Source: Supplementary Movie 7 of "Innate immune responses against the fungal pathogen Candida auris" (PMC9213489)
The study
The authors compare how two human fungal pathogens, Candida auris (strain BJCA001) and Candida albicans (strain SC5314), interact with host cells and the innate immune system, in cell culture and in mice.

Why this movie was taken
It is one of a series in which each fungus is filmed with a different human epithelial or endothelial cell line. Here live C. auris is co-incubated with A549 cells, a human adenocarcinoma line. A separate movie shows C. albicans with the same line. There is a single greyscale transmitted-light panel with no fluorescent marker, no labels, no printed clock and no scale bar. The recording covers 5 h in total; playback is 20 frames per second, with 1 s of video equal to 20 min, so about 1 min per frame (300 frames). The methods give live imaging on an Olympus SpinSR10 at 63x or 100x; which was used here, and the ratio of yeast to A549 cells, are not stated.

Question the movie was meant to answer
How do C. auris cells and A549 cells behave towards each other over 5 h, and are any fungal cells taken up by the A549 cells?

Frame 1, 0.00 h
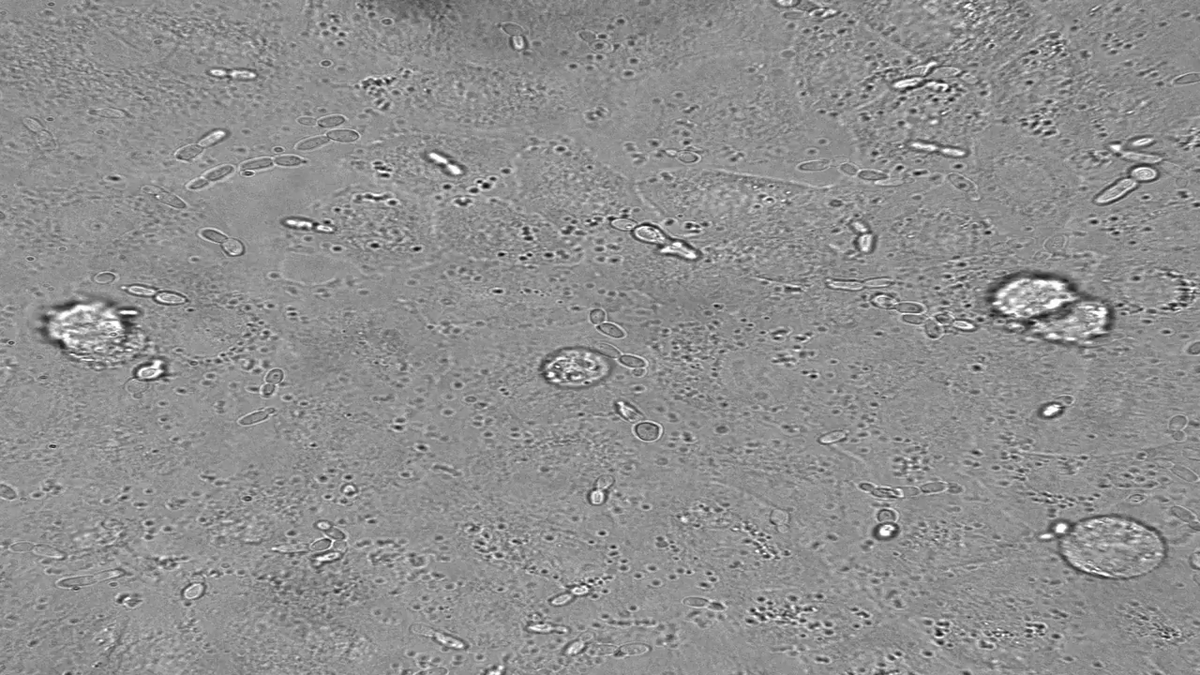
A549 cells, a human lung adenocarcinoma line resembling alveolar type II epithelium, form a nearly continuous sheet here, so spread and thin that faint borders and clusters of granules, probably lipid droplets, lamellar bodies or other vesicles, are most of what shows them. They are not professional phagocytes. In other work, C. albicans enters epithelial cells in its hyphal form, by provoking endocytosis or by forcing its own way in (PMC5511855). C. auris usually grows as budding yeast and rarely makes filaments, so the film asks whether yeast multiplying on this epithelium are engulfed, damage it, or are simply tolerated.

At the start, the fungus already appears to be in its growth cycle: many oval yeasts are joined as mother-bud pairs or short chains, and none carries a long hypha. Not all are typical: at the upper right a swollen, round cell carries a rod-shaped partner, and a chain near the upper middle has enlarged compartments. Differing contrast probably reflects different heights, and an outline overlapping a flat cell cannot by itself separate a yeast inside from one above or below.

Most A549 cells are flat and look intact. A few are rounded: the smooth one with a yeast at its edge could be in mitosis, while the coarse, refractile ones, including a touching pair, could be dying, detaching or recently divided. Since they were round from the outset, the filmed interaction cannot be credited with rounding them.

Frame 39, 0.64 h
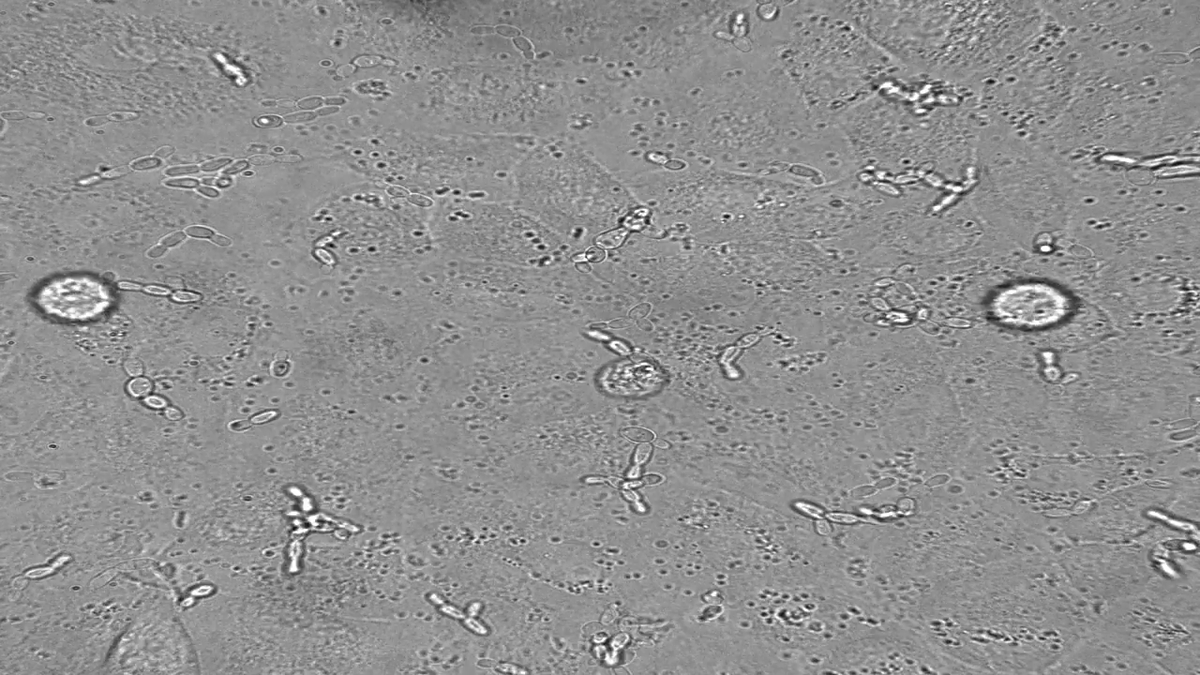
A large A549 cell completes division with yeasts touching both flanks. The smooth rounded cell at the lower right squares off by about 0.27 h, pinches symmetrically across its middle by 0.28 to 0.32 h, and becomes two lobes that flatten in place until they are hard to separate from the sheet by about 0.5 h. A furrow followed by respreading fits cytokinesis, so fungal contact did not block division or re-adhesion here. The adjoining partners of both coarse, refractile cells also fade into the sheet while the other cell stays round, perhaps daughters respreading, though collapse is possible. Another A549 cell, at the lower left, becomes domed with a tapered edge, either retracting or starting to round up. Most of the sheet remains intact.

C. auris is building chains through budding, with daughters staying attached. Not every apparent gain is growth: the group below the left rounded cell, stacked on end at first, tips into view as a chain of about four by 0.25 h and shows about four still at 0.64 h. Most compartments are oval and constricted at their junctions, but at the upper right a swollen cell lies among elongated, rod-like ones, and an enlarged chain near the upper middle ends in a branched compartment. Many groups turn or shift, suggesting weak attachment; one chain now touches the left rounded cell end-on, but no engulfment is visible.

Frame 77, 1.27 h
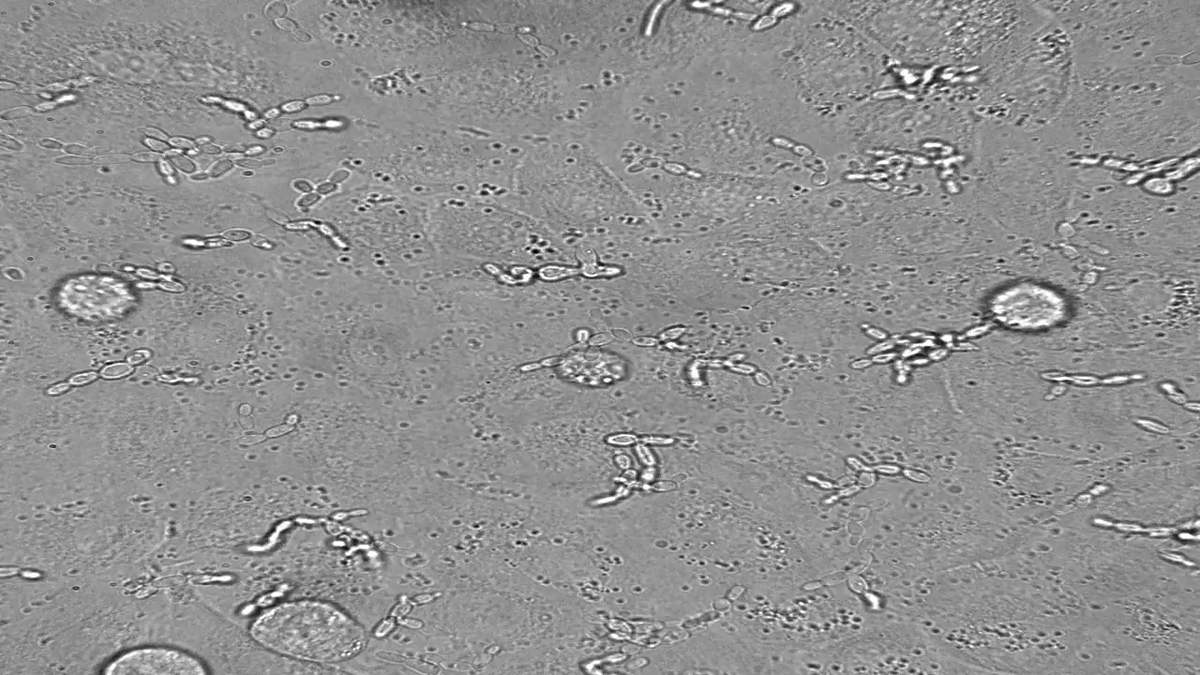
C. auris keeps budding without releasing its daughters, so pairs and short chains become branched clusters. The cluster beside the right-hand rounded A549 cell fills in and extends a branch that meets that cell's edge at about 1.17 to 1.27 h; most of its compartments stay oval and pinched, so budding, with some turning of the cluster, probably made this contact. Incomplete digestion of the septum after division could explain the attachment, as other isolates also fail to release daughters (PMC4990711). The rounded cell forms no visible cup around the tip, and nothing shows uptake.

Not all fungal growth here is yeast. At the upper middle, a smooth, parallel-sided filament without pinched junctions enters the field by about 1.0 h and its tip advances steadily, as a hypha would; it could be a rare C. auris filament or another fungus. Left of the central A549 cell, a branched, unpinched body sits on the end of a yeast chain.

At the lower left, the domed A549 cell loses its tapered edge and becomes smoothly round. A second rounds up beside it between about 1.05 and 1.27 h, with yeast chains at its margin. Such fast, smooth rounding fits mitosis, but injury or detachment is possible. The central rounded cell shifts back and forth, probably because it is loosely held. Most of the sheet stays flat and granular, so the fungus has not yet caused general damage.

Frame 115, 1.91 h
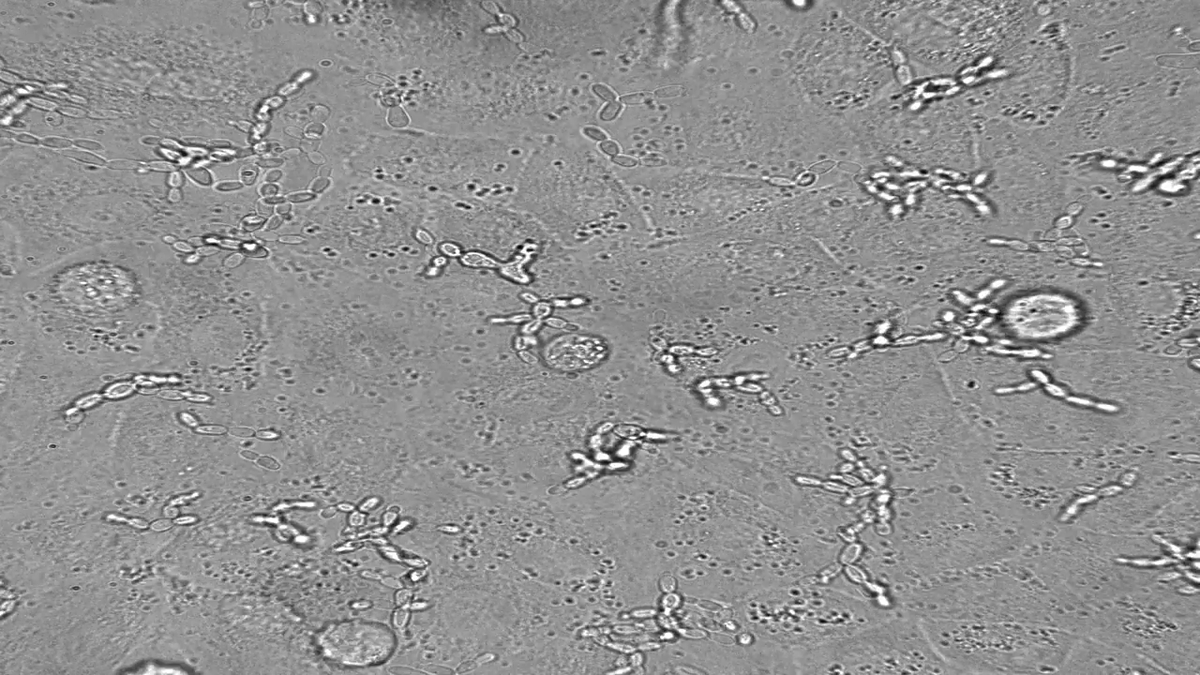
The lower-left A549 cell that rounded beside the yeast chains was in mitosis. It stays smooth until 1.49 h, is two abutting round daughters by 1.59 h, and these separate by 1.81 h, one already respreading into the sheet by 1.91 h. This settles the earlier doubt about injury for this cell: contact with yeast did not stop its cytokinesis or re-adhesion. Its neighbour blebs at its edge from about 1.42 h, looks two-lobed by 1.54 h and is then smaller and round, so it probably also divided, but it is cut off by the field edge. The left rounded A549 cell loses contrast, probably flattening, and the chain touching it moves away.

C. auris keeps budding into branched clusters, mostly of oval, pinched compartments. The exceptions persist: the smooth filament at the upper middle lengthens until about 1.57 h, then its tip blurs, probably rising above the focal plane, and a swollen body with three unpinched lobes is now clear left of the central A549 cell. The cluster at the right-hand rounded A549 cell comes apart near 1.49 h, so its links are probably weak. The part left at the cell grows and turns along its flank, yet the cell shows no cup or engulfment. Contact here looks like surface attachment or crowding, with no general damage to the sheet.

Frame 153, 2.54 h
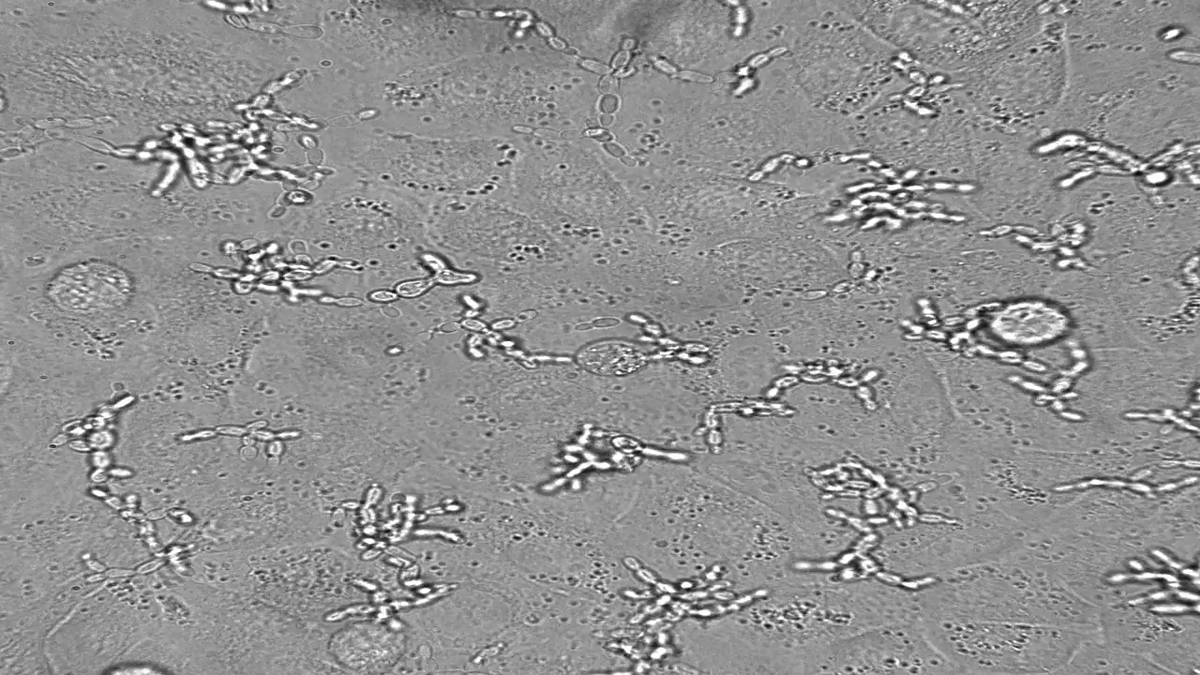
C. auris is still budding without separating, and its chains are now crowded enough to break, drift and tangle. The cluster at the right-hand rounded A549 cell splits again: its outer part comes free around 2.3 h, while the part left at the cell comes close to another chain. Some large clusters therefore reflect collisions as well as growth. Most compartments are oval and pinched, but the three-lobed body stays attached to a short chain that has broken off its neighbours by 2.3 h, and a straight strand appears at the upper right from about 2.4 h.

That rounded A549 cell now has yeast on two sides, because a separate chain swings against its opposite flank at 2.32 h, moves off, then touches again at 2.54 h. Such reversible contact favours loose attachment over engulfment, and no membrane cup appears.

The central A549 cell changes partners: the cluster wrapped along its flank swings away after about 2.06 h, a chain from the other side reaches it between 2.3 and 2.4 h, and it has chains at both ends only from about 2.5 h. It is already oval at 2.11 h, before the second chain arrives, so pulling by chains need not explain its shape. The late-spreading lower-left daughter fades, consistent with flattening, although it keeps a round outline. The surrounding sheet remains largely intact.

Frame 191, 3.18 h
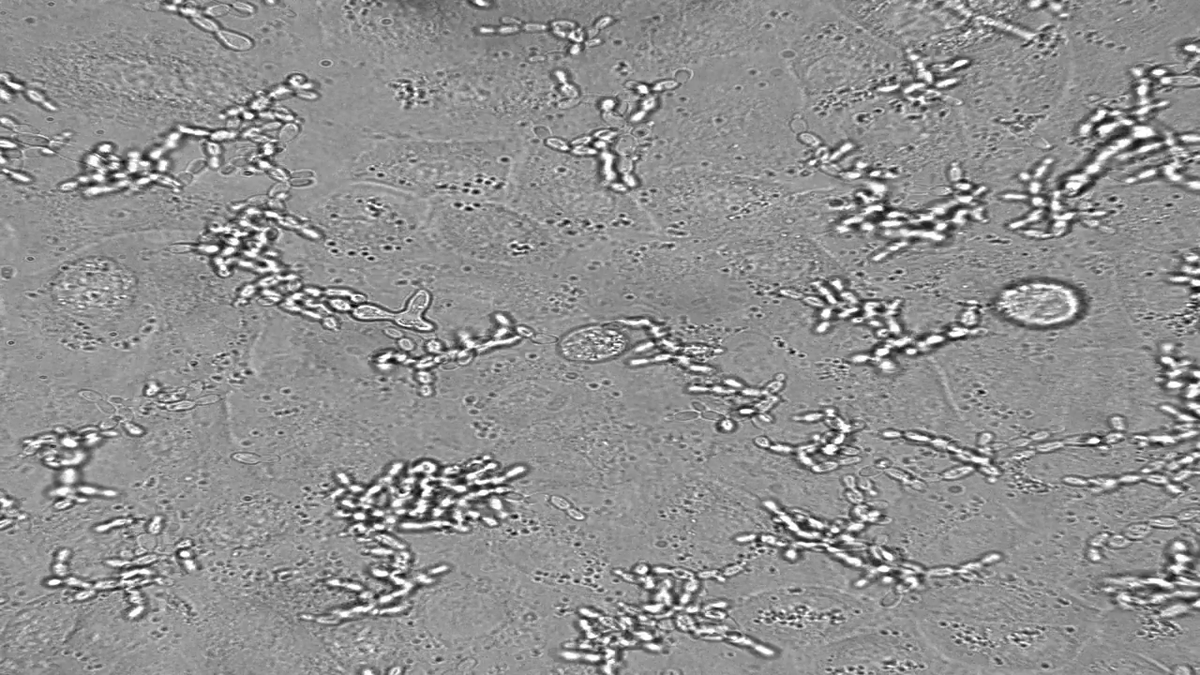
C. auris is now building aggregates by collision as well as budding, and their links can both hold and fail. Two clusters in the lower middle meet by 2.76 h and stay together as one dense mass. At the upper right, a cluster and a neighbouring chain join from about 2.76 h, then part by 3.18 h. Tangling or weak cell-surface adhesion could explain this. Most compartments stay oval and pinched. The exceptions are the three-lobed body, which is caught by a cluster on the left, and the straight strand at the upper right, whose tip moves farther over the sheet by 3.18 h and is too long and unpinched to be a yeast chain.

The right-hand rounded A549 cell loses its visible yeast contacts: the lower chain moves off by 2.76 h, and the last touching branch swings away by 3.18 h. The cell keeps its smooth, refractile outline, so the long contact at this edge did not lead to uptake of that cluster.

The central A549 cell also loses one chain by about 2.86 h but remains compact. The lower-left daughter fades further, consistent with flattening. The sheet shows no general retraction despite the growing fungal load.

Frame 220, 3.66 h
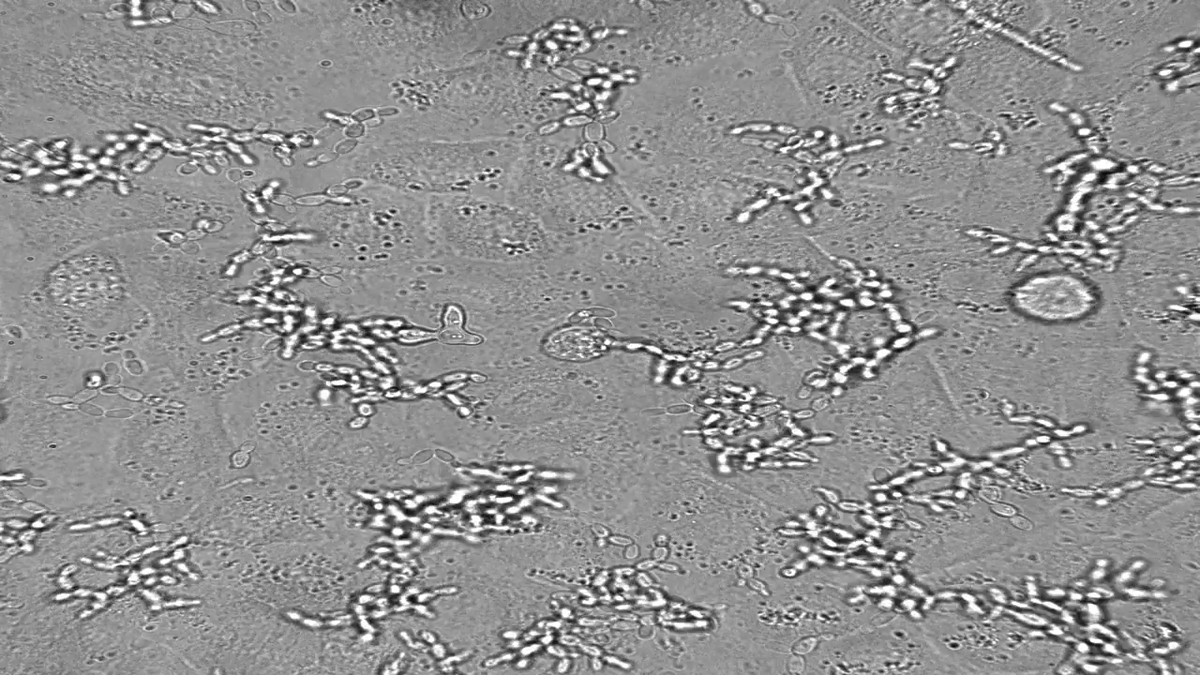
C. auris is now linking its clusters into networks, mainly by collision, with continued budding adding cells too slowly to explain the abrupt joins. Two groups left of the right-hand rounded A549 cell meet by 3.26 h and hold together as an open ring. At the lower right, chains swing and rearrange until, at 3.66 h, a nearly continuous meshwork spans several formerly separate clusters.

Fungal growth is not all oval yeast. The three-lobed body still sits at the end of the left-centre cluster, keeping its shape, so it is one lasting structure rather than a passing overlap. The straight strand at the upper right extends along its own axis at a steady pace of roughly four yeast-lengths an hour. Where it passes beyond the granular A549 cell its sides are smooth and unpinched, so the beading nearer its origin may partly come from the granules around it. Steady advance in one line favours a filament growing at its tip, although its other end is hidden and sliding is possible.

The right-hand A549 cell loses its earlier neighbours, but a cluster from above reaches its upper edge by 3.66 h. The central cell remains rounded with a chain at one end and faint yeasts overlapping its margin. Neither shows a clear engulfing cup. The surrounding sheet still shows no general retraction, so heavy fungal load has not yet visibly disrupted it.

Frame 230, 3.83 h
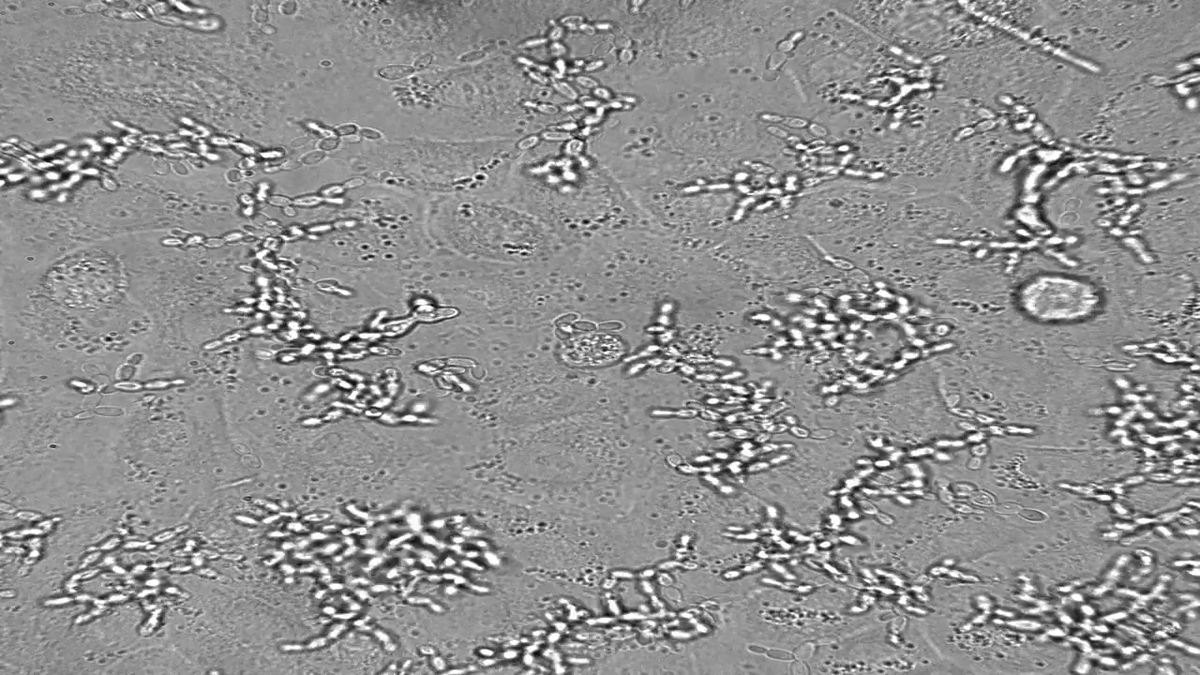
C. auris clusters are now breaking up and rejoining within minutes, so the networks of the previous note were temporary: the lower-right meshwork has split by 3.83 h. On the left, the lower cluster pulls away from its neighbour and sheds a branch by 3.78 h. The large lower mass broadens and shifts abruptly between 3.80 and 3.83 h, too fast for budding; turning or settling of a loosely held aggregate, perhaps moved by fluid flow, is more likely. Weak links between cells could explain both breakage and rejoining.

The three-lobed fungal body turns with its cluster, and one lobe probably tips toward the viewer, so its lobes seem firmly joined, though this does not show why it is misshapen.

The central A549 cell loses its end-on chain by 3.80 h; the chain swings into the cluster below. This again indicates reversible contact. Fine yeasts still overlap the cell's upper margin, but show no clear uptake. The epithelial sheet remains without general retraction.

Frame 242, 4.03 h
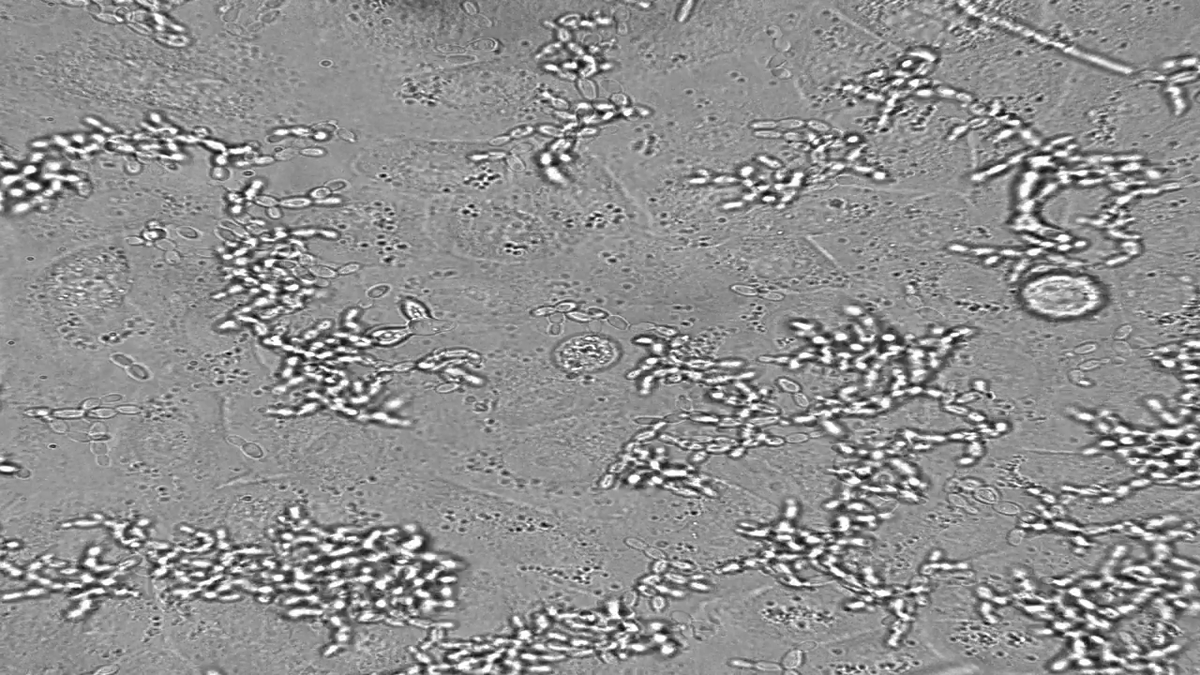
C. auris clusters are now consolidating faster than budding could achieve, with loosely held aggregates folding and catching on one another. The open ring left of the right-hand rounded A549 cell collapses into a compact mass by about 3.93 h, then links to the chain below from about 3.96 h. On the left, two clusters close together by 4.03 h, and the large lower mass meets its left-hand neighbour. Branched shapes probably help chains interlock, but earlier breakages suggest these joins may not last.

The right-hand A549 cell is touched again from above from about 3.86 h and remains smooth and round, with no engulfing cup. At the central cell, the yeasts overlapping its upper margin have swung clear by 4.03 h, so they were lying against or over it, not inside.

The upper-right strand advances by roughly one yeast length, its newest part smooth and parallel-sided, and a second smooth, straight filament enters at the upper middle by about 4.0 h. Two such objects lengthening at their ends make growing filaments likelier than sliding debris. The flat epithelium shows no general retraction.

